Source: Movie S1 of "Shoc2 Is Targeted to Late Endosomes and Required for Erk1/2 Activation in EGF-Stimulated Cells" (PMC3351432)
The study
The authors use fluorescence microscopy of living and fixed mammalian cultured cells, RNAi and rescue experiments to ask where Shoc2, a putative scaffold protein that binds RAS and RAF, is located in the cell, and what it does in signalling from the EGF receptor to ERK1/2.

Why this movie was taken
It is part of the basic description of Shoc2 in living cells. Cos1 cells were transfected with Shoc2-tRFP (wild-type Shoc2 with a red fluorescent tag at its C-terminus) and treated with 10 ng/ml EGF for 10 min at 37°C before filming; live-imaged cells were kept in serum-free medium beforehand. One greyscale panel, in which brightness reports Shoc2-tRFP. Widefield fluorescence at room temperature. The caption states one image every 5 s for 2 min; the file has 30 frames, slightly more than that implies, so exact timing is unsure. No clock or scale bar is printed. There is no pre-EGF period in the stated timing.

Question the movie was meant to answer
How is Shoc2-tRFP distributed in a living cell after EGF treatment, and does that distribution change or move over about two minutes?

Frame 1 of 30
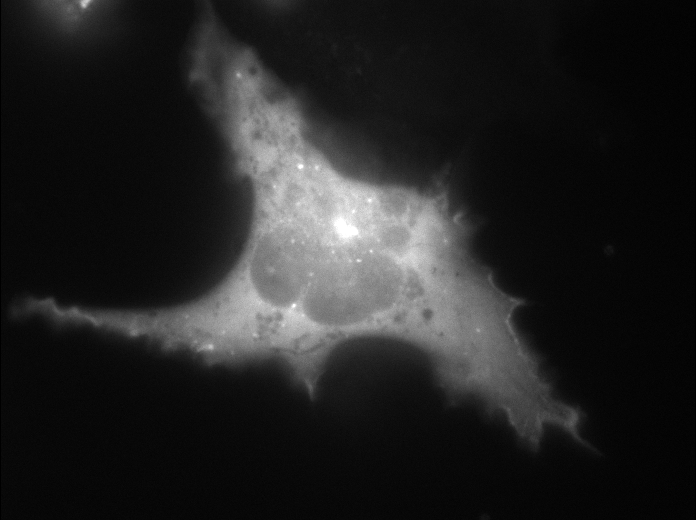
Shoc2 is a leucine-rich-repeat scaffold that helps link active RAS to RAF. EGF-bound receptors recruit Grb2 and SOS, SOS loads RAS with GTP, and RAF then drives MEK and ERK1/2. In other work, Shoc2 with M-RAS and the phosphatase PP1 removes an inhibitory phosphate from RAF. Receptors meet EGF at the plasma membrane but are internalised within minutes, so after 10 min at 37°C many should already be in endosomes. The movie asks where Shoc2 sits at this stage and whether those pools move.

In this Cos1 cell most Shoc2-tRFP is spread through the cytosol and fills the long protrusions, as expected of a soluble scaffold. The nucleus, bilobed or two abutting nuclei, holds less; some of its apparent signal is cytosol above and below in widefield. Rounded organelles, probably vacuoles or lipid droplets, exclude the protein. A smaller pool is concentrated in an intense cluster beside the nucleus and in scattered puncta, probably vesicles, with the cluster where endosomes, lysosomes and Golgi usually gather; aggregated overexpressed protein could look similar. Bright lines at the cell margin could be membrane-associated Shoc2 or simply folded, thicker edges. Without a pre-EGF frame or endosome marker, none of this can yet be credited to EGF.

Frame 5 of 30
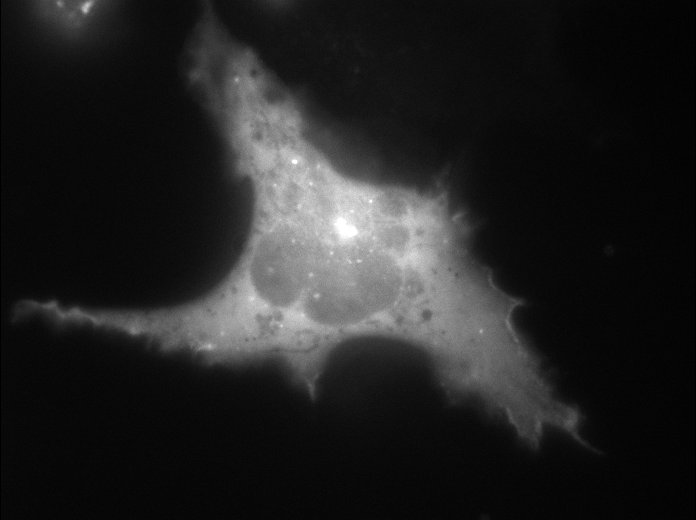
Shoc2-tRFP puncta are moving independently of one another while the bulk cytosolic pool, the lower nuclear signal and the cell outline stay essentially the same. This suits small vesicles carried in short runs, probably by motors on microtubules, and argues against a fixed deposit of protein, although mobile aggregates are not excluded.

The clearest step involves the bright punctum in the cleft between the nuclear lobes. It holds its place at first, then vanishes, and a dimmer, softer spot appears over the neighbouring lobe, shifted by roughly a fifth of that lobe's width. It is probably the same vesicle passing above or below the nucleus and leaving focus, but one sampling interval separates the two positions; the new spot then creeps a little farther the same way, which favours one vesicle. The brightest punctum on the other side of the nucleus, at the base of the long arm, first creeps inward, then steps outward within one interval by about a fifth of the smaller lobe's width and stops, a brief run between pauses.

The large juxtanuclear cluster stays put, like a pericentriolar organelle hub or a static aggregate. The movement cannot be assigned to EGF.

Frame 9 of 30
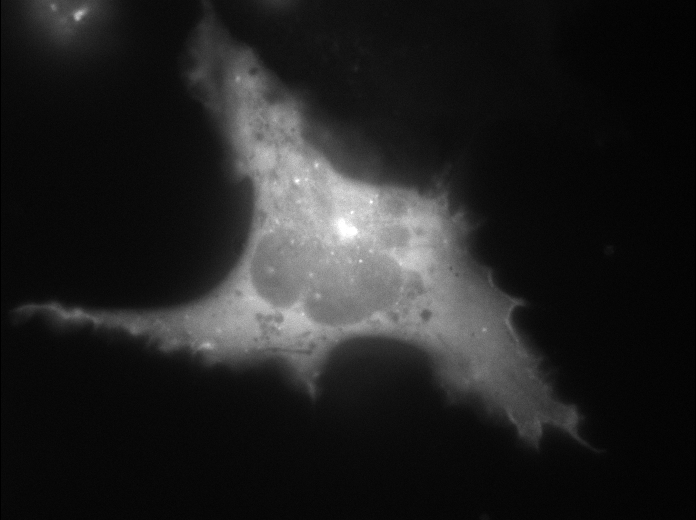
The brightest Shoc2-tRFP punctum, on the long-arm side of the nucleus, switches from pausing to travelling. It barely moves at first, then over the last two sampling intervals runs inward toward the nucleus by about a third of the smaller lobe's width, looking slightly dimmer as it goes. This is longer than its outward step before, and in the opposite direction. Pause and run is typical of endosomes in other cells, and the inward direction suits dynein on microtubules, though no motor is labelled. A passively carried particle is less likely, because its neighbour at the cell margin and the large cluster hold position.

A close pair of puncta overlying the nucleus resolves into one brighter spot, which could be docking, fusion or one leaving focus.

Beneath the nucleus, a looped, thread-like organelle that excludes Shoc2 opens into a nearly straight line, probably a mitochondrion being pulled along the cytoskeleton. The cytosolic pool keeps its distribution, so traffic here moves only the minor punctate fraction.

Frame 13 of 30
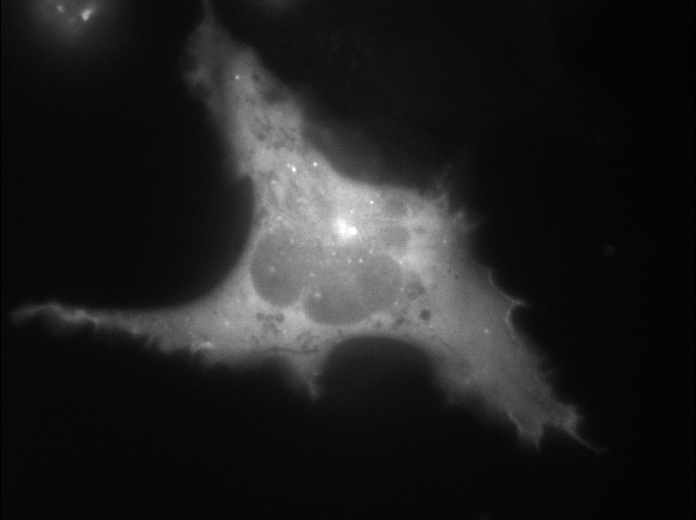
The brightest Shoc2-tRFP punctum reverses. After its inward run it holds still for one sampling interval, then travels back outward toward the long arm over the next two, covering about a quarter of the smaller nuclear lobe's width, and stops. It brightens as it goes, so its dimming on the way in was probably a focus change rather than loss of Shoc2. By the end, a fainter punctum sits close against it, a possible contact between vesicles or a chance overlap.

Reversals like this are common for endosomes in other cells, which carry both dynein and kinesin, and they weaken the earlier suggestion of dynein-driven inward delivery. Puncta near the juxtanuclear cluster, and the cluster itself, barely shift, so cytoplasmic flow is an unlikely cause.

The dark thread beneath the nucleus, probably a mitochondrion, bends again after straightening, so it is flexing rather than being steadily pulled. The cytosolic pool and lower nuclear signal stay unchanged, with no visible net shift of Shoc2 between compartments.

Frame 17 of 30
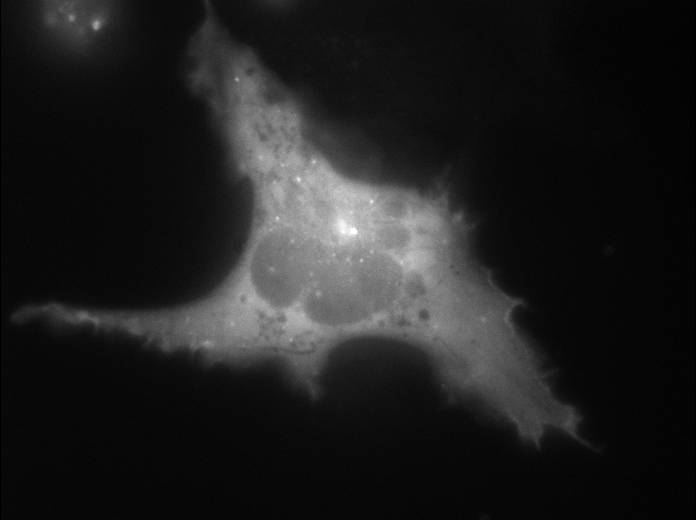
The close pair of Shoc2-tRFP puncta at the base of the long arm separates, so their contact was probably brief docking or a chance overlap, with no fusion visible. The fainter partner moves away toward the arm within the first sampling interval, then holds still. The brighter one creeps back toward the nucleus through the whole stretch, covering about a fifth of the smaller lobe's width, slower than its earlier inward run. This suits a vesicle carrying opposing motors, or one pulled about while loosely tethered, and shows no committed delivery to the juxtanuclear cluster. Another carrier, far out in the arm, steps inward a similar distance and returns, so back-and-forth travel is not peculiar to one punctum.

The cluster keeps its place but now resolves into a haze with one compact punctum. The fading signal has dropped below the display ceiling that hid this structure, and the haze stays about 1.4 times as bright as nearby cytosol, so no loss of Shoc2 need be invoked. The Shoc2-excluding thread, probably a mitochondrion, relaxes its kinks into a smoother, hooked curve. The cytosolic pool again shows no redistribution: this late after EGF, Shoc2's overall partition looks steady while individual carriers shuttle.

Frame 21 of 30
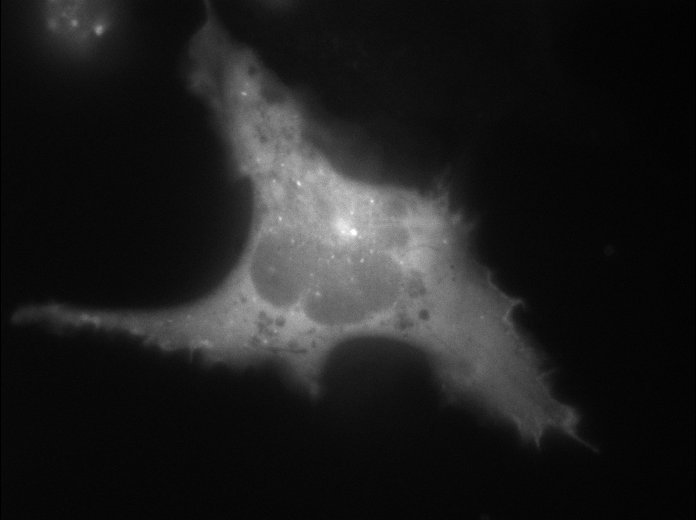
Several Shoc2-tRFP carriers run while others pause. The longest run is beneath the nucleus, where a punctum travels past the Shoc2-excluding organelles toward the long, thin protrusion, covering nearly half of the smaller nuclear lobe's width over the last three intervals; it dims midway, so this is probably rather than certainly one vesicle. The carrier far out in the long arm hardly moves at first, then goes about a quarter of that width toward the cell body, mostly within one interval, and stops. Runs in unlike directions resemble motor-driven vesicle movement rather than flow, though neither membrane nor motor is labelled. The brightest punctum at the arm's base shifts slightly and then holds, so its inward creep has ended.

A punctum near the adjacent cell margin moves inward and fades to a faint patch, more likely by leaving focus than by releasing Shoc2. Below the nucleus, the hooked, Shoc2-excluding thread loses its upturned tip, which remains beside it as a short separate piece. Mitochondrial fission is possible, but a flexible thread with its bend tilted out of focus would look the same.

The juxtanuclear cluster and cytosolic pool keep their distribution, with no visible net delivery to the cluster.

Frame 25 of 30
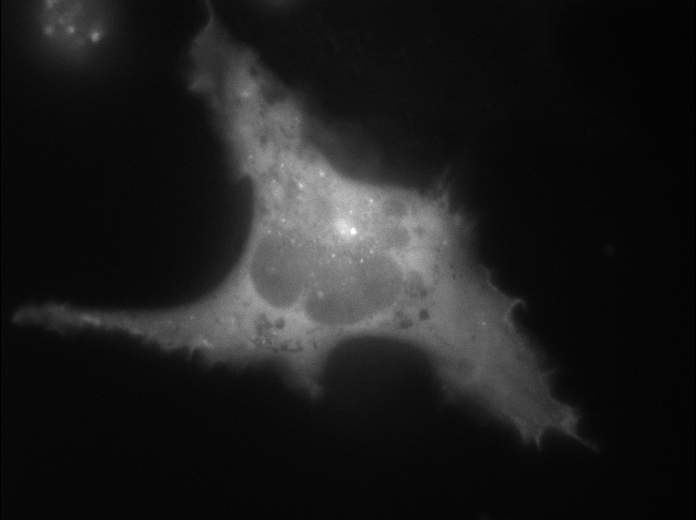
The Shoc2-tRFP carriers mostly pause in this interval, and their clearest changes are in depth rather than along the cell. Near the cell margin at the arm's base, a diffuse patch sharpens into a distinct punctum and then drifts slightly inward. This may be the carrier that faded earlier, which would support loss of focus over release of Shoc2. The formerly brightest punctum holds still, almost vanishes for a single sampling interval, then returns at about three quarters of its contrast and only slightly displaced; so quick a return favours a dip out of focus. The far-arm carrier keeps the position it reached after its run, then blurs. Vesicles shifting in depth would explain all three, although tRFP signal alone cannot exclude Shoc2 exchanging on and off membranes.

Below the nucleus, the main Shoc2-excluding thread takes a curved, scalloped shape, while the short piece beyond its end stays separate with both in view. That keeps mitochondrial fission possible, though a linking stretch out of focus is not excluded.

The juxtanuclear cluster, the cytosolic pool and the lower nuclear signal remain steady relative to one another, so carriers still move without visibly redistributing Shoc2.

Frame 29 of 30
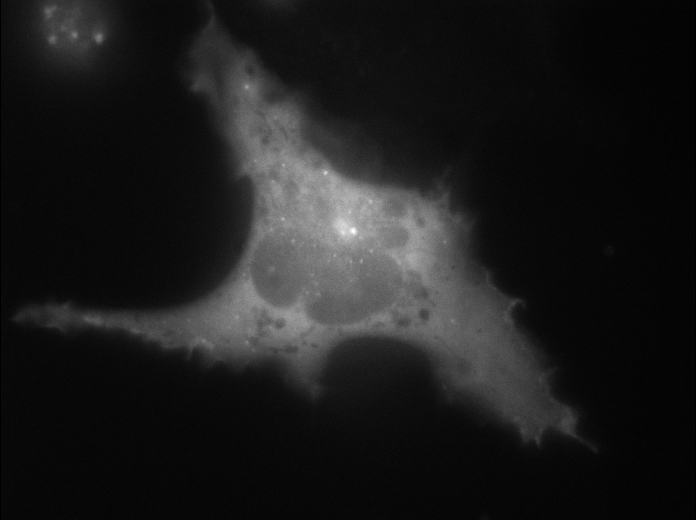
Shoc2-tRFP carriers resume moving, each on its own schedule, while the bulk pool stays put. In the broad protrusion, a punctum is replaced within the first sampling interval by one about two thirds of the smaller lobe's width nearer the nucleus, which then barely moves. This could be one fast inward run, or a second vesicle entering focus.

The far-arm carrier sharpens again slightly farther outward, so its earlier blur was probably a depth change rather than Shoc2 release. The margin punctum at the arm's base also sharpens, whereas one deeper in the base, probably the formerly brightest, fades at once and does not return; that loss could be focus or Shoc2 dissociation. Below the nucleus, the Shoc2-excluding chain flattens, as a flexing mitochondrion would.

The juxtanuclear cluster, cytosolic pool and lower nuclear signal hold steady. Over this short post-EGF window, Shoc2 looks mainly cytosolic with a small, mobile, probably vesicular fraction; EGF dependence and vesicle identity remain untested here.

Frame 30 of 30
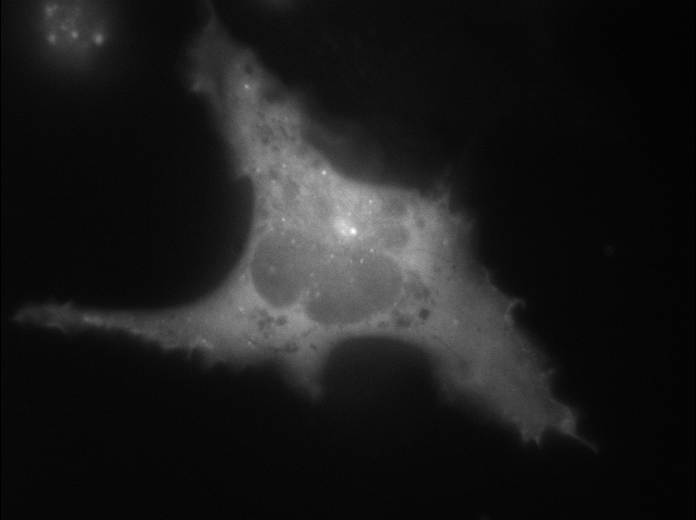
Most Shoc2-tRFP carriers are paused over this single sampling interval, while one makes a short step. A faint punctum at the base of the long arm, near the cell edge, appears about a sixth of the smaller nuclear lobe's width closer to the nucleus, probably the same vesicle making a brief run. Its neighbours, the margin punctum and the far-arm carrier hardly shift, so cytoplasmic flow or whole-cell drift cannot explain the step. The carrier in the broad protrusion moves only slightly from where it arrived, close to another pause. Over the nucleus, one faint punctum creeps slightly and a couple fade, most simply by leaving focus.

Below the nucleus, the main Shoc2-excluding chain stays continuous, a thin stretch joined to a thicker, folded end, so it shows no new break. The short piece beyond that end was already separate and remains so.

The juxtanuclear cluster, cytosolic pool and lower nuclear signal end the movie in nearly their starting proportions, although the whole cell is dimmer, so individual carriers move without visibly shifting Shoc2's overall partition. Whether EGF set that partition cannot be judged without a pre-EGF frame.

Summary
Shoc2 helps active RAS engage RAF, which drives MEK and ERK1/2. Throughout the movie, most Shoc2-tRFP remains cytosolic and lower over the nucleus, with minor pools in puncta and a juxtanuclear cluster. Times assume 5 s per frame, and so are approximate. By about 40 s (frame 9), the brightest punctum at the long arm's base has moved inward. It reverses by about 60 s (frame 13), then creeps inward again by about 80 s (frame 17). By about 100 s (frame 21), a punctum beneath the nucleus has probably run outward toward the thin protrusion while a far-arm carrier runs inward. Others apparently change depth, so these are probably motor-carried vesicles.

The cluster keeps its place. Its apparent shrinkage to a haze with one sharp punctum comes from fading: early frames are clipped at the display ceiling, and the unclipped haze stays about 1.4 times as bright as nearby cytosol. The whole cell fades by about a quarter, probably by bleaching. By about 145 s (frame 30), Shoc2 shows no clear large-scale transfer between cytosol, nucleus and puncta.

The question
The movie answers this partly. After EGF, Shoc2-tRFP is mainly cytosolic, lower over the nucleus, and concentrated in scattered puncta and a juxtanuclear cluster; frames 1 and 30 show this arrangement at both ends. The punctate pool clearly moves: frames 1, 9 and 17 show displacement near the arm's base, and frame 13 a reversal. The proportions change little: nuclear signal over the larger lobe is about 0.71 of perinuclear cytosol at the start and 0.69 at the end. Clipping hides any early change inside the cluster's core, and focus shifts and bleaching prevent us from measuring slow exchange. With one main cell, no pre-EGF period and no organelle marker, the movie cannot show that EGF caused this distribution or identify the puncta as endosomes.

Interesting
1. Carriers pause and reverse independently. Opposing dynein and kinesin can produce runs, pauses and reversals on purified vesicles without added regulators (PMC10662051), and I am fairly confident that transport is active. In other work, a fragment from the C-terminus of Shoc2 sits on moving Rab7-positive late endosomes with or without EGF (PMC3689688), so these may be similar carriers. Rab7 co-imaging would test identity and separate vesicles from aggregates; nocodazole or dynein inhibition would test transport.

2. Below the nucleus, a dark, Shoc2-excluding thread loses its hooked tip between frames 18 and 20, and a short piece stays separate to frame 30. This could be mitochondrial fission. I am confident of the lasting gap, but not that the thread is a mitochondrion or that no link lies out of focus. A mitochondrial dye and confocal stacks would test it.

3. The bright margin opposite the long, thin protrusion curls at its tip into a hook, already visible by frame 21. This could be a folding ruffle where Shoc2 meets active RAS, or merely thicker cytoplasm. The companion movie of the S2G mutant, a form targeted to the plasma membrane (PMC3689688), shows broad bright ruffles unlike these thin edges, so any membrane pool here is probably small. The shape change is clear; recruitment is speculative. Co-imaging a membrane dye, free RFP and a RAS-GTP sensor before and after EGF would test it.

